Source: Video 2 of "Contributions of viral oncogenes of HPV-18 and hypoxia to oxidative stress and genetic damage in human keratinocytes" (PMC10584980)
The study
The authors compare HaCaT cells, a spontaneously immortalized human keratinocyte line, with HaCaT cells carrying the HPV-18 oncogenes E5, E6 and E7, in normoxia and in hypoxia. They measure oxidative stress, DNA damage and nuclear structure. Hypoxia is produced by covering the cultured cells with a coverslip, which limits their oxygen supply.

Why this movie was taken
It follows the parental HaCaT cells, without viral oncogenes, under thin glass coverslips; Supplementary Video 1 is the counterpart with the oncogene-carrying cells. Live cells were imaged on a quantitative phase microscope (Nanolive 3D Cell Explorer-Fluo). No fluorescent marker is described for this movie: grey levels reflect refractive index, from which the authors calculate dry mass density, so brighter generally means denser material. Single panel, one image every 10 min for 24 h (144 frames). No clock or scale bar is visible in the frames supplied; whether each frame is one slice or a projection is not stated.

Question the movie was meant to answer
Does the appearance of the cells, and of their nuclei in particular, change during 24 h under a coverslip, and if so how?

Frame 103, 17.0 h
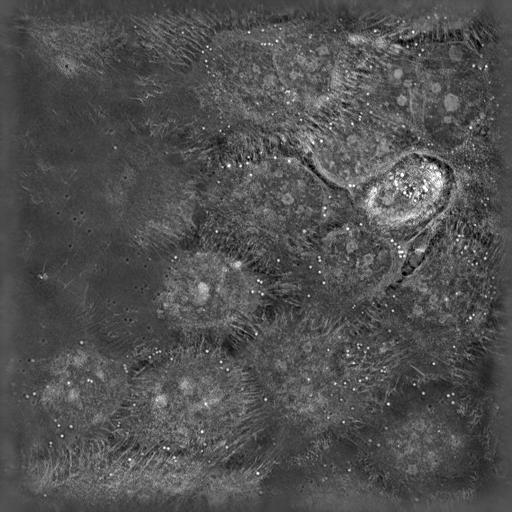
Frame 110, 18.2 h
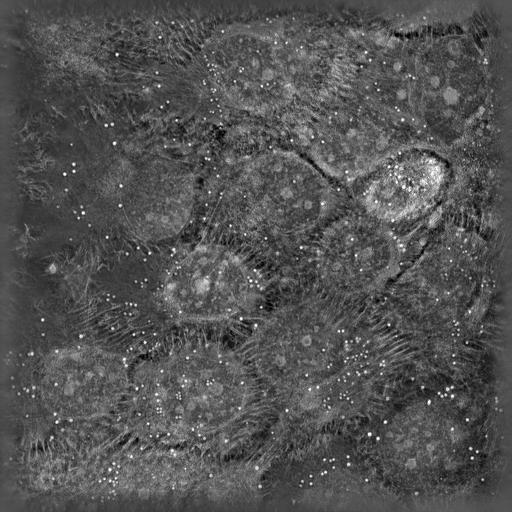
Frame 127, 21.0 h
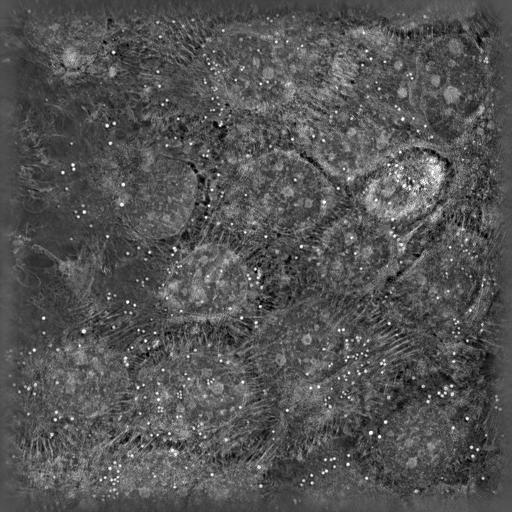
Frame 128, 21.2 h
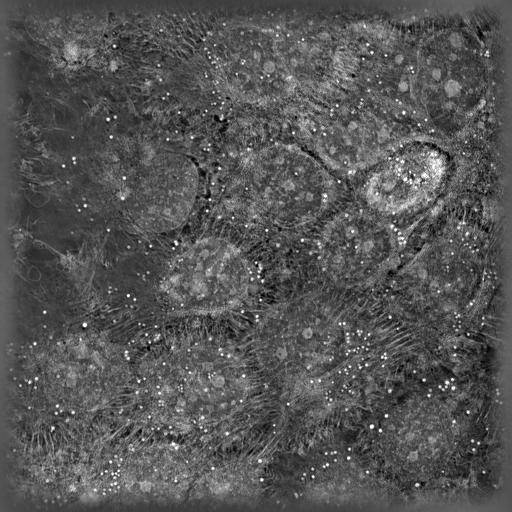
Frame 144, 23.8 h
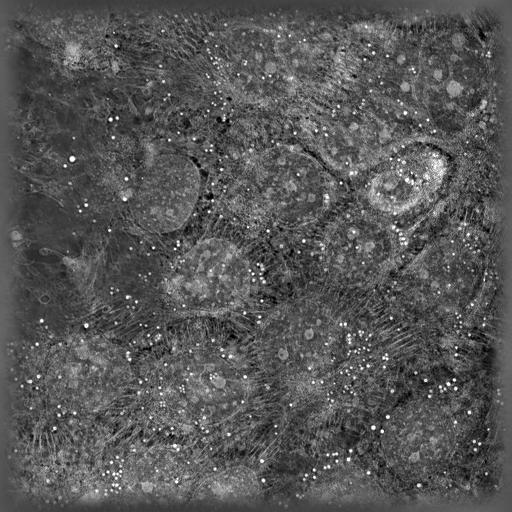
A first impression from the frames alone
Dense droplets keep increasing after the cells have stopped moving. Seen: by the earlier counts, small dense droplets rise from about 30 at 8 h to about 120 at 14.5 h, then exceed 300 by 23.8 h, although transport ends by about 16.5 h. Later sharpness explains only part of this. Known: lipid storage increases in hypoxia but normally needs active metabolism. Inference: if the late rise is real, either metabolism outlives motility, or droplets form passively as membranes break down, lipid separates out, or mineral or protein precipitates at low pH. The early and late rises may be two different processes.

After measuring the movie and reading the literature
Late droplet increase is mostly an imaging effect
In one movie of oxygen-starved skin cells, tiny dense spots build up while the cells still move; the apparent further rise after movement stops is mainly the same spots seen more brightly, with few clearly new ones.

One test comes first because it could not be run: counting droplets in the full volume. The movie shows one plane or projection, so what follows is about visible spots in one field.

HaCaT keratinocytes under a coverslip fill with small, bright, round bodies. The first reader saw their number keep climbing after the cells stopped moving, and asked whether metabolism outlives motility or droplets form passively in dying cells.

The raw climb is real: 156 spots at 14.5 h, 414 at 23.8 h, at a fixed threshold. But the image also gains contrast. Dark spots, which cannot be droplets, rise from 101 to 365, and from 15.3 h the count follows contrast with a correlation of 0.97. Scaled to texture the count is flat, but that correction is too strong, because texture brightened more than the droplets did.

So I asked whether the late spots were already there. Pooling ten frames at 16-17.5 h and ten at the end gives 334 and 422 round spots, a 26% rise. Of the 422, 345 were already above threshold at the same place early, 73 were dimmer and 4 were below half. Corrected for the droplets' own brightening, the rise is 5%, or 8-10% at other thresholds. Fifteen late spots qualify as births and seven early ones as losses. Synthetic births were caught in 69% of trials, so about 22 births is a fair estimate. In a random sample of 20 newly crossing spots, 2 or 3 looked truly new. By eye the same constellation persists from frame 92 to 144.

Some results go the other way. Births exceed losses, so a small net addition is possible. Bright droplets gain 27-33% in signal against 12-21% for texture, which may be slow growth, although the largest step comes with a field shift at frames 127-128. In Video 1, with the viral oncogenes, only 57% of 87 late droplets trace back to 16 h, so late addition there is not excluded.

The source paper discusses nuclear dots only; its Fig. 4A shows the cytoplasmic ones in hypoxia without comment. Accumulation of lipid droplets within 24 h of hypoxia is known from PMC5739538 and PMC4390155. Nothing here shows that these bodies are lipid.

Conclusion: in this field the bodies build up before arrest and then mostly persist. The large second rise is mainly existing spots becoming brighter, for reasons not tested, and the two-process idea is not supported.

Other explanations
1. Many new droplets form after arrest through surviving metabolism. For: raw counts; Video 1 trace-back of 57%. Against: 15 of 422 birth candidates in the main movie. Untested: inhibitors. As main cause: 0.06.
2. Passive lipid separation or precipitation. Same counts for and against; composition untested. As main cause: 0.04.
3. Growth of existing droplets instead of new ones. For: integrated signal +27-33% against +12-21% for texture; half-maximum radius 0.95 to about 1.2 px. Against: near the resolution limit, saturation, and the largest step at the shift at frames 127-128. If true, the 'gain' I corrected for would be partly biology, but still not a rise in number. About 0.25 as a contribution.
4. Droplets drifting into the imaged plane as cells settle. Would explain the early part of the +14% to +26% pooled rise. Cannot be tested without stacks.
5. Detector noise. Rejected: spots are round, bright and persist for hours.

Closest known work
PMC5739538 (opened, passages): nearest. Cancer cells at 0.5% oxygen for 24 h accumulate triglyceride 2-3-fold and lipid droplets because HIG2 blocks ATGL. Same: more droplets within 24 h of hypoxia. Differs: endpoint staining, other cell types, no single-droplet timing.
PMC10584980 (opened): same cells; dots visible in Fig. 4A, not described.
PMC4390155 (opened, passages): HeLa at 1% oxygen for 24 h, HIF-1/lipin-1 droplets, Nile Red endpoint.
PMC11930138 (opened, passages): HCT116 at 1% oxygen for 72 h, endpoint.
PMC9755289 (opened, passages): same group's coverslip model; acidification, reduced mitochondrial potential; no droplet passage found.
PMC12196323 (opened, little text returned): hypoxic droplets in prostate cancer.
PMC12727127 (abstract only): label-free droplet tracking.
Left as new: only the unstained timing in one field (build-up before arrest, then persistence), which is a detail rather than a new phenomenon.

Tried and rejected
Fixed-threshold counts alone (dark-spot control rises too). Texture-scaled counts as sole proof (over-correct; replaced by the droplets' own gain). At strict texture scaling pooled counts even fall (136 to 35 at 9 MAD), a sign of that over-correction, not of loss. Display rescaling as sole cause. Whole-field registration of Video 1 before about frame 110, replaced by patch tracking. Two scripts gave no result. Forward tracking of early spots is unreliable (0.50 at frame 98), so no death rate is claimed. Half-maximum radii are weak evidence (near resolution).

